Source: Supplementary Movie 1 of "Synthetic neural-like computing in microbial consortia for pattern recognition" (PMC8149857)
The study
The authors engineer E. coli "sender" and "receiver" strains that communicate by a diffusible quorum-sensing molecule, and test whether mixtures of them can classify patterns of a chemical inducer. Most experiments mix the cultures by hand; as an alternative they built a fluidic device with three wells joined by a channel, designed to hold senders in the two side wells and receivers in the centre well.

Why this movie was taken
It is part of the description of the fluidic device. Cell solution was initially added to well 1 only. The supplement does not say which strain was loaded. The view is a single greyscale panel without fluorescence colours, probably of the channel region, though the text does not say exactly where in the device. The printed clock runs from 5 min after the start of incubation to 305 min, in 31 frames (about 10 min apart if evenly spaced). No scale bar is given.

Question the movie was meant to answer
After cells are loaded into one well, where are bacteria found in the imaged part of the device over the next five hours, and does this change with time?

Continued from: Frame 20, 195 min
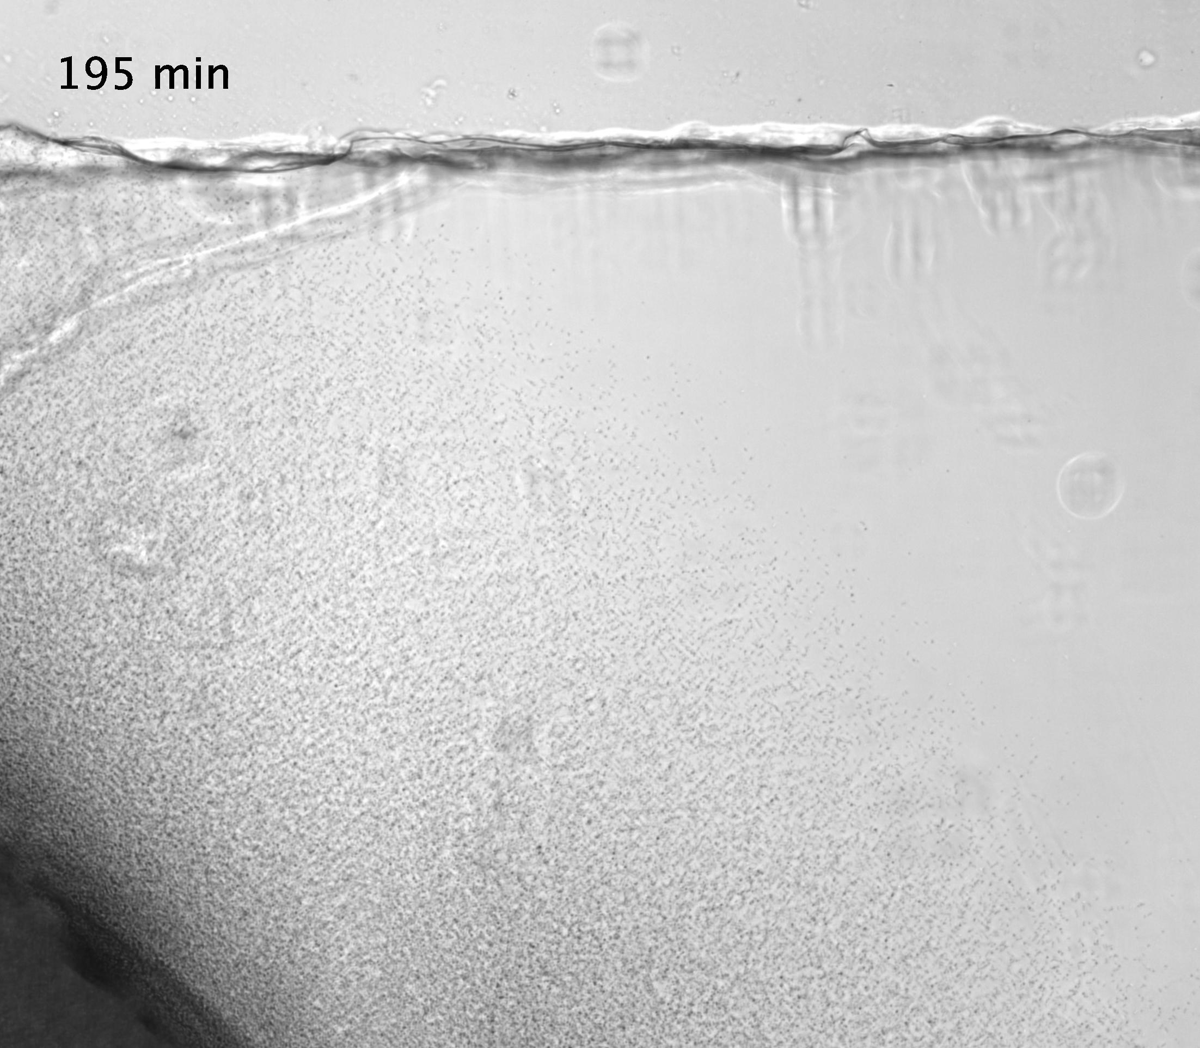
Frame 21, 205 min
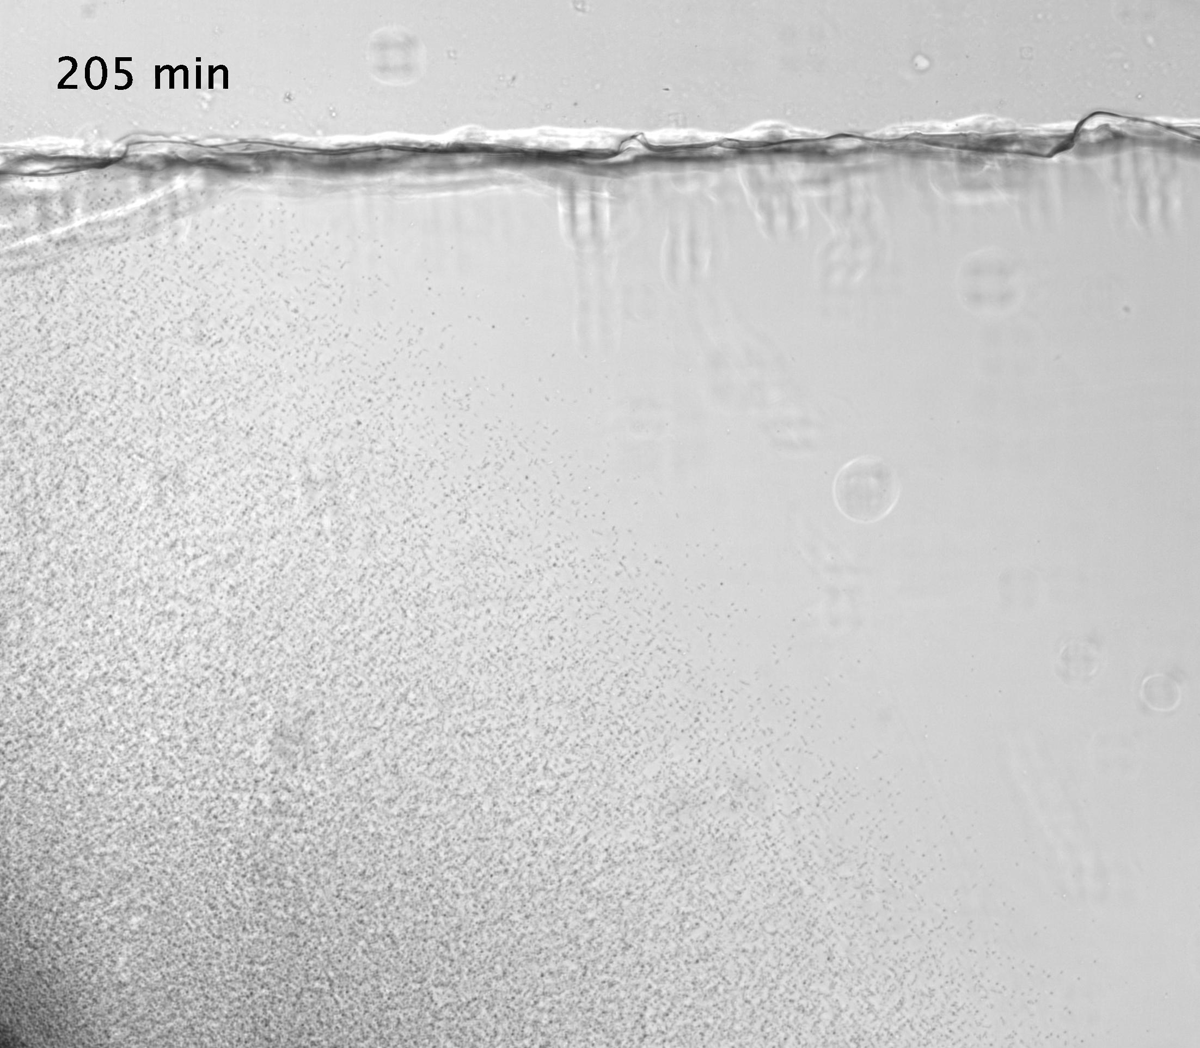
The bacteria are still advancing into the clear area, with no sign that crowding or nutrient shortage has slowed their leading edge. The view was moved again, so the darker region at the source boundary has largely left the field rather than thinned. Measured against the fixed debris, the scattered edge has advanced roughly 15-20 µm, judged by cell length, which matches the earlier pace of about 2 µm per minute. The edge is still a fringe of separate rods grading into a dense layer, as expected if dividing cells disperse at random, though gentle flow would also fit.

The newly exposed area ahead contains no recognisable bacterial population, and the strip beyond the main boundary still shows no comparable rise. Small quorum-sensing molecules typically diffuse several hundred micrometres in ten minutes, so any signal should far outrun these cells. The device therefore probably delays mixing more than it prevents it.

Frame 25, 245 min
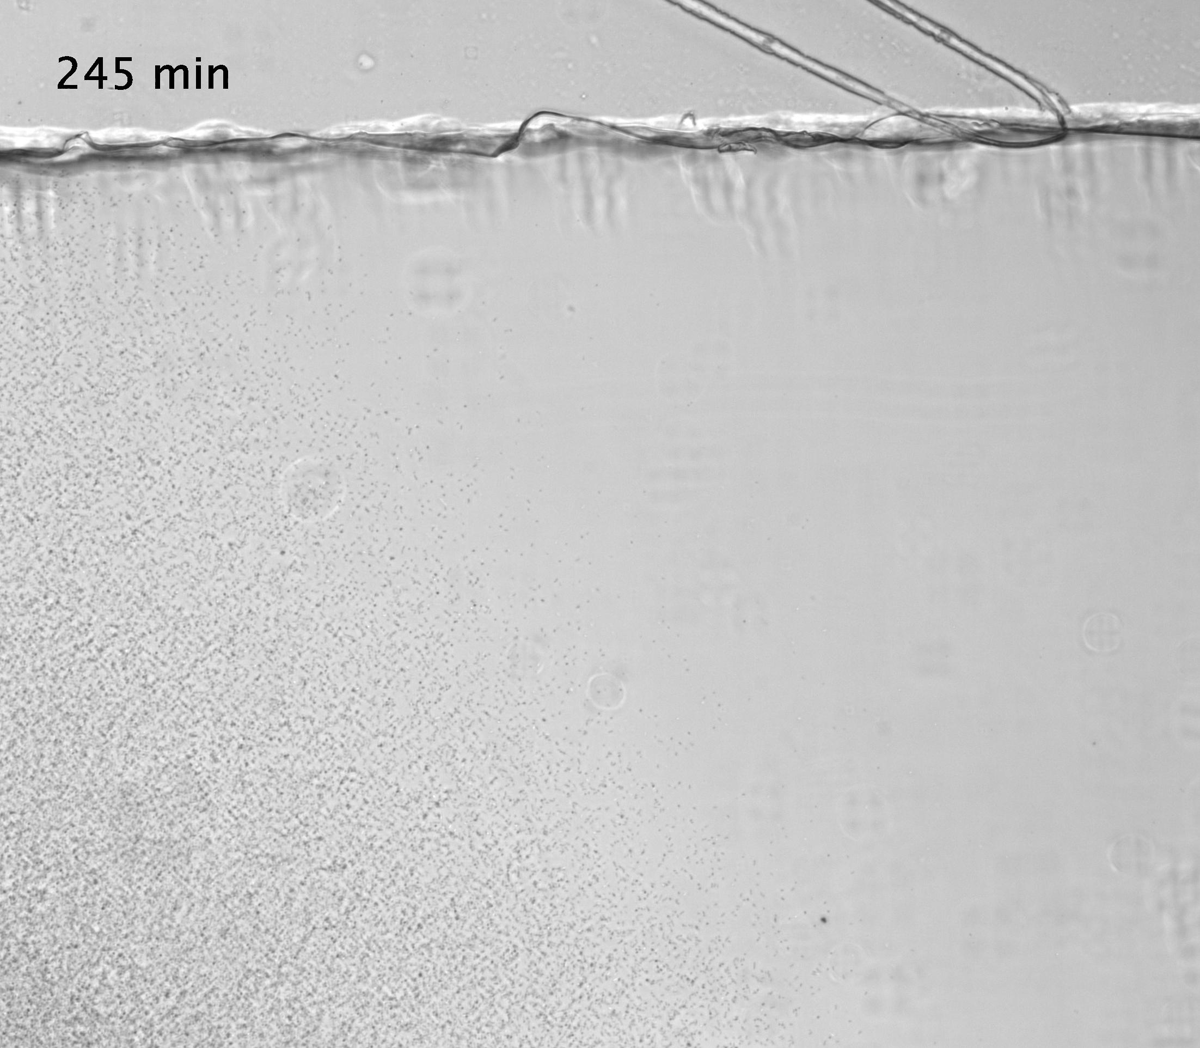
The bacteria are still colonising the clear area, and their front has not slowed. At 205 min scattered rods stopped well short of two fixed debris bodies. They reach the nearer body around 225 min, spread past it by 235, and by 245 surround both. Judged by cell length, the front covers roughly 2-3 µm per minute, at least its earlier pace. That is still below the flow-free front reported for poorly motile E. coli, so neither swimming nor flow is needed to explain it, though neither is excluded.

The view moved twice, so the sparser look of the population comes from the field following the edge; around the debris, density clearly rose. Between 225 and 235 min, with the view and focus steady, cells around a larger round body increased about fourfold. Division is too slow for that, so most of the cells filling the fringe arrive from behind. The front's lagging part, next to the main boundary, has caught up somewhat. Random dispersal would even out a slanted front this way, whereas flow slowed by a wall should not.

No second population is seen ahead, and the strip beyond the main boundary shows no comparable rise.

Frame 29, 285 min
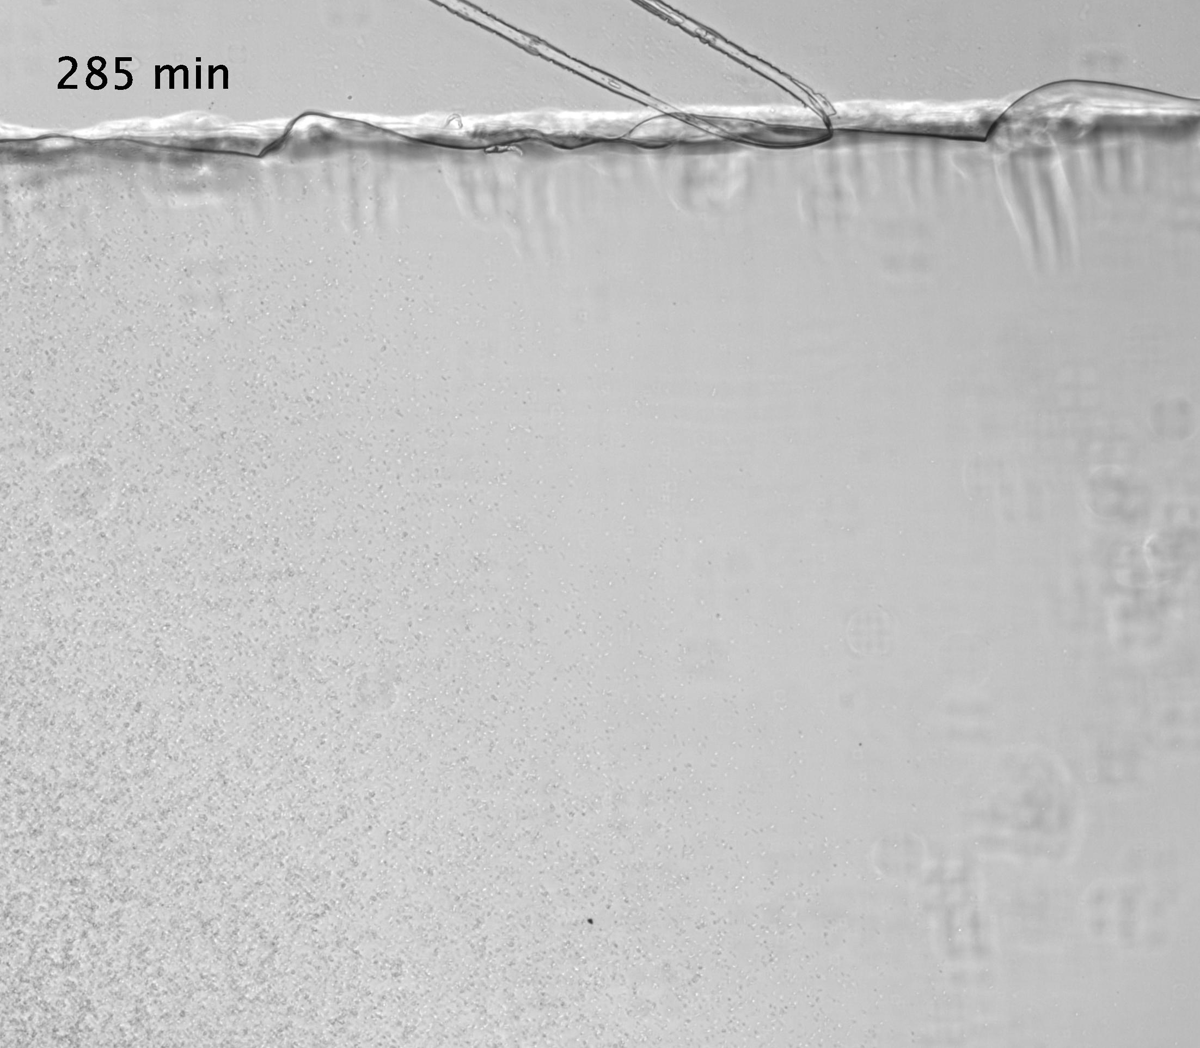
The bacteria are still spreading into the clear area without stalling. The view moved by 265 min, but against the fixed debris the front shows real progress. The small dark speck lay just ahead of the scattered edge at 245 min, had rods around it by 265, and by 285 cells lie well beyond it. Judged by cell length, the pace from 245 to 275 min is about 2 µm per minute, at or slightly below the earlier pace. Density also rose around the two debris bodies, probably through division plus continued supply.

Scattered cells now extend farther ahead of the dense layer, and this broadening was already visible by 265-275 min. A growth-driven front should keep a fairly constant profile, so the widening may mean dispersal is outpacing division. A focus change at 285 min dims the cells and turns many into bright points, so the edge and density there cannot be compared closely with earlier frames. The side next to the main boundary still lags, but it has advanced somewhat more than the rest, which supports dispersal over wall-slowed flow.

The newly exposed area shows no second population, and the strip beyond the boundary shows no comparable rise.

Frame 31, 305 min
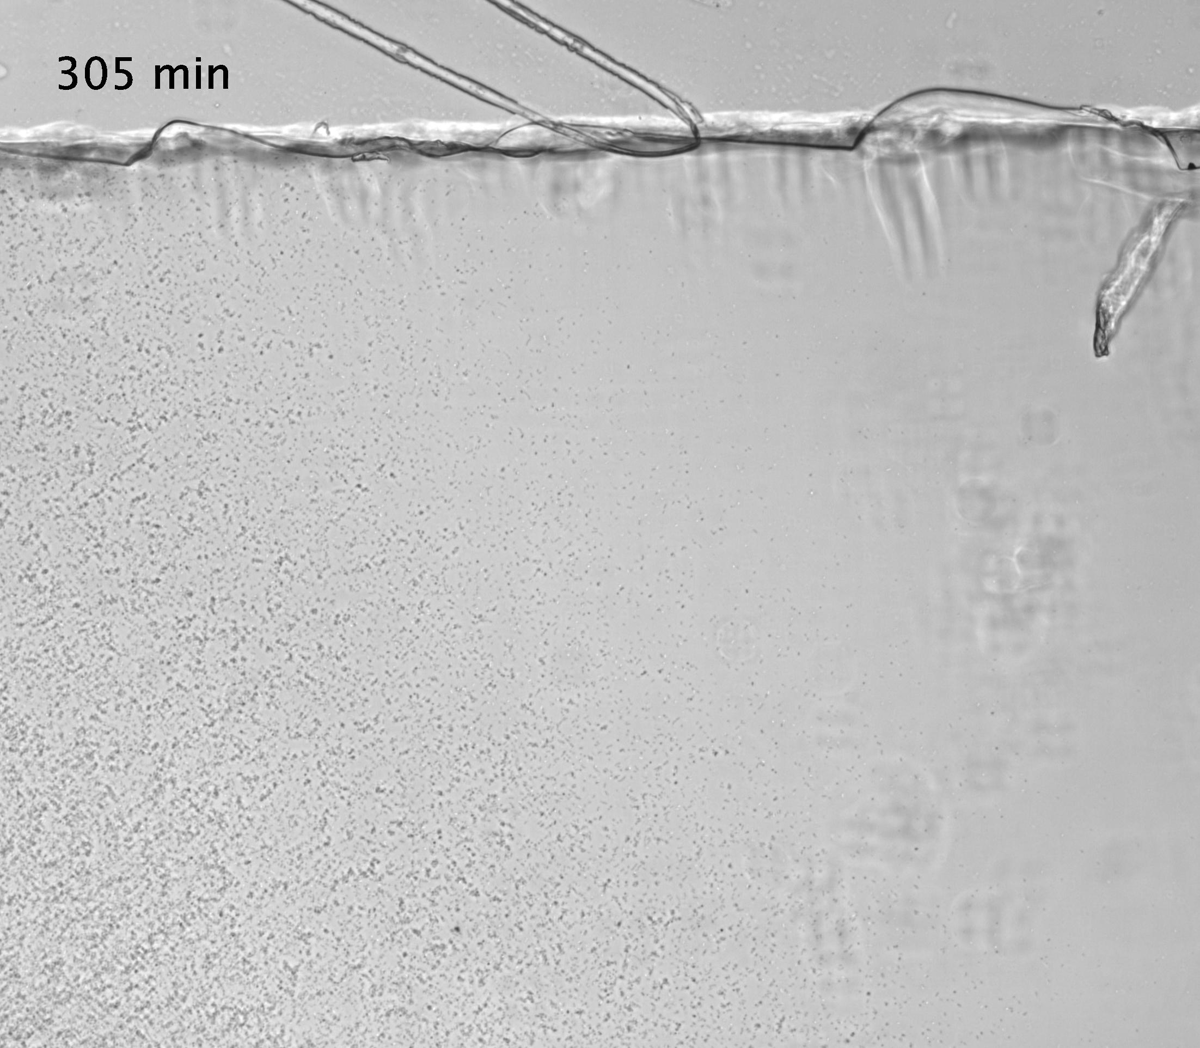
The bacteria are still spreading at the end of the five hours, with no plateau. The view moved by 295 min and then held still, and cells became more distinct as the focus changed, so 285 to 295 min overstates the advance. From 295 to 305 min, scattered cells still reach farther, appearing among the blurred surface flaws ahead. The front therefore keeps at least its earlier pace. Its fringe stays broad even with cells in clearer focus, so the widening was probably not only an artefact and suggests dispersal alongside division.

Cells next to the main boundary still lag behind those farther away, but the lag has shrunk steadily and is now only about half of what it was at 155 min. The slanted front is straightening across the channel. Sideways dispersal toward the boundary would do this, whereas flow slowed by a wall should have made the lag grow. Flow is not ruled out, but this pattern does not favour it.

The strip beyond that boundary shows no comparable rise, and no second population appears ahead. The imaged region thus went from nearly cell-free to progressively colonised. Transport delays cell mixing, but no complete barrier is evident along the open path.

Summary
Engineered E. coli senders and receivers communicate through a small quorum-sensing molecule, so the device must let molecules travel between wells while holding cells back. After one well was loaded, no bacteria were recognisable at 5 min. Small particles, probably E. coli, gathered in the dark compartment from 25 to 45 min, made clearer by refocusing, then advanced toward the slanted boundary and carpeted the compartment by 85 min. Resolved rods lined the boundary at 95 min and formed a graded sheet by 125 min. The population then spread through the clear area until 305 min, filling in behind a fringe of separate cells and passing around the tip of a fibre. The front moved roughly 2-3 µm per minute, judged by cell length and fixed debris because the view was moved repeatedly. That makes several hundred micrometres between 125 and 305 min. Division with random dispersal probably drove this spread, although slow flow or weak motility may contribute. The signal, being small, should outrun the cells.

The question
Bacteria were first recognisable in the dark compartment, then colonised the clear area progressively, so their distribution changes strongly with time. The clear area is empty at 5 min, partly occupied at 125 and 155 min, and cells continue into newly viewed regions at 245 and 305 min. The authors likewise describe cells diffusing away from well 1. The strip beyond the main boundary holds only fixed specks and shows no comparable rise, and no second population arrives from ahead. The movie answers this clearly for the imaged region, but only partly for the device: the location, loaded strain and scale are unknown, no other well is identified, and arrival there is not shown. Sparse, out-of-focus cells could be missed.

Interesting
1. The front shows no sustained slowing over about three hours, whereas passive diffusion from a fixed source should slow. Proliferation renewing the edge is a good candidate, since poorly motile E. coli made constant fronts of about 5 µm per minute without flow in microchannels (PMC5338255). The pace need not last: in the companion movie, loaded from well 3, the front advanced the other way but stood nearly still from about 270 to 370 min while cells thickened behind it. I am moderately confident in the steady pace, less in the cause. Compare growth-arrested and non-flagellated cells, with tracer beads to measure flow.

2. The fringe broadens late, from about 265 min, while the lag of cells next to the main boundary falls to about half its 155-min value. The front thus straightens across the channel, which favours sideways dispersal over flow slowed by a wall; the slanted source explains the initial lag. I am moderately confident in the straightening, less in the broadening, since focus changed at 285 min. Fluorescent cells, depth stacks and fast tracking would test this.

3. At 305 min the cells behind the fringe look patchier, with small clusters, than the sheet at 155 min. They could be daughters staying together on a surface, or aggregates. Confidence is low because focus and field differ. Follow lineages at one-minute intervals, and test whether gentle shear or an adhesin deletion disperses clusters.

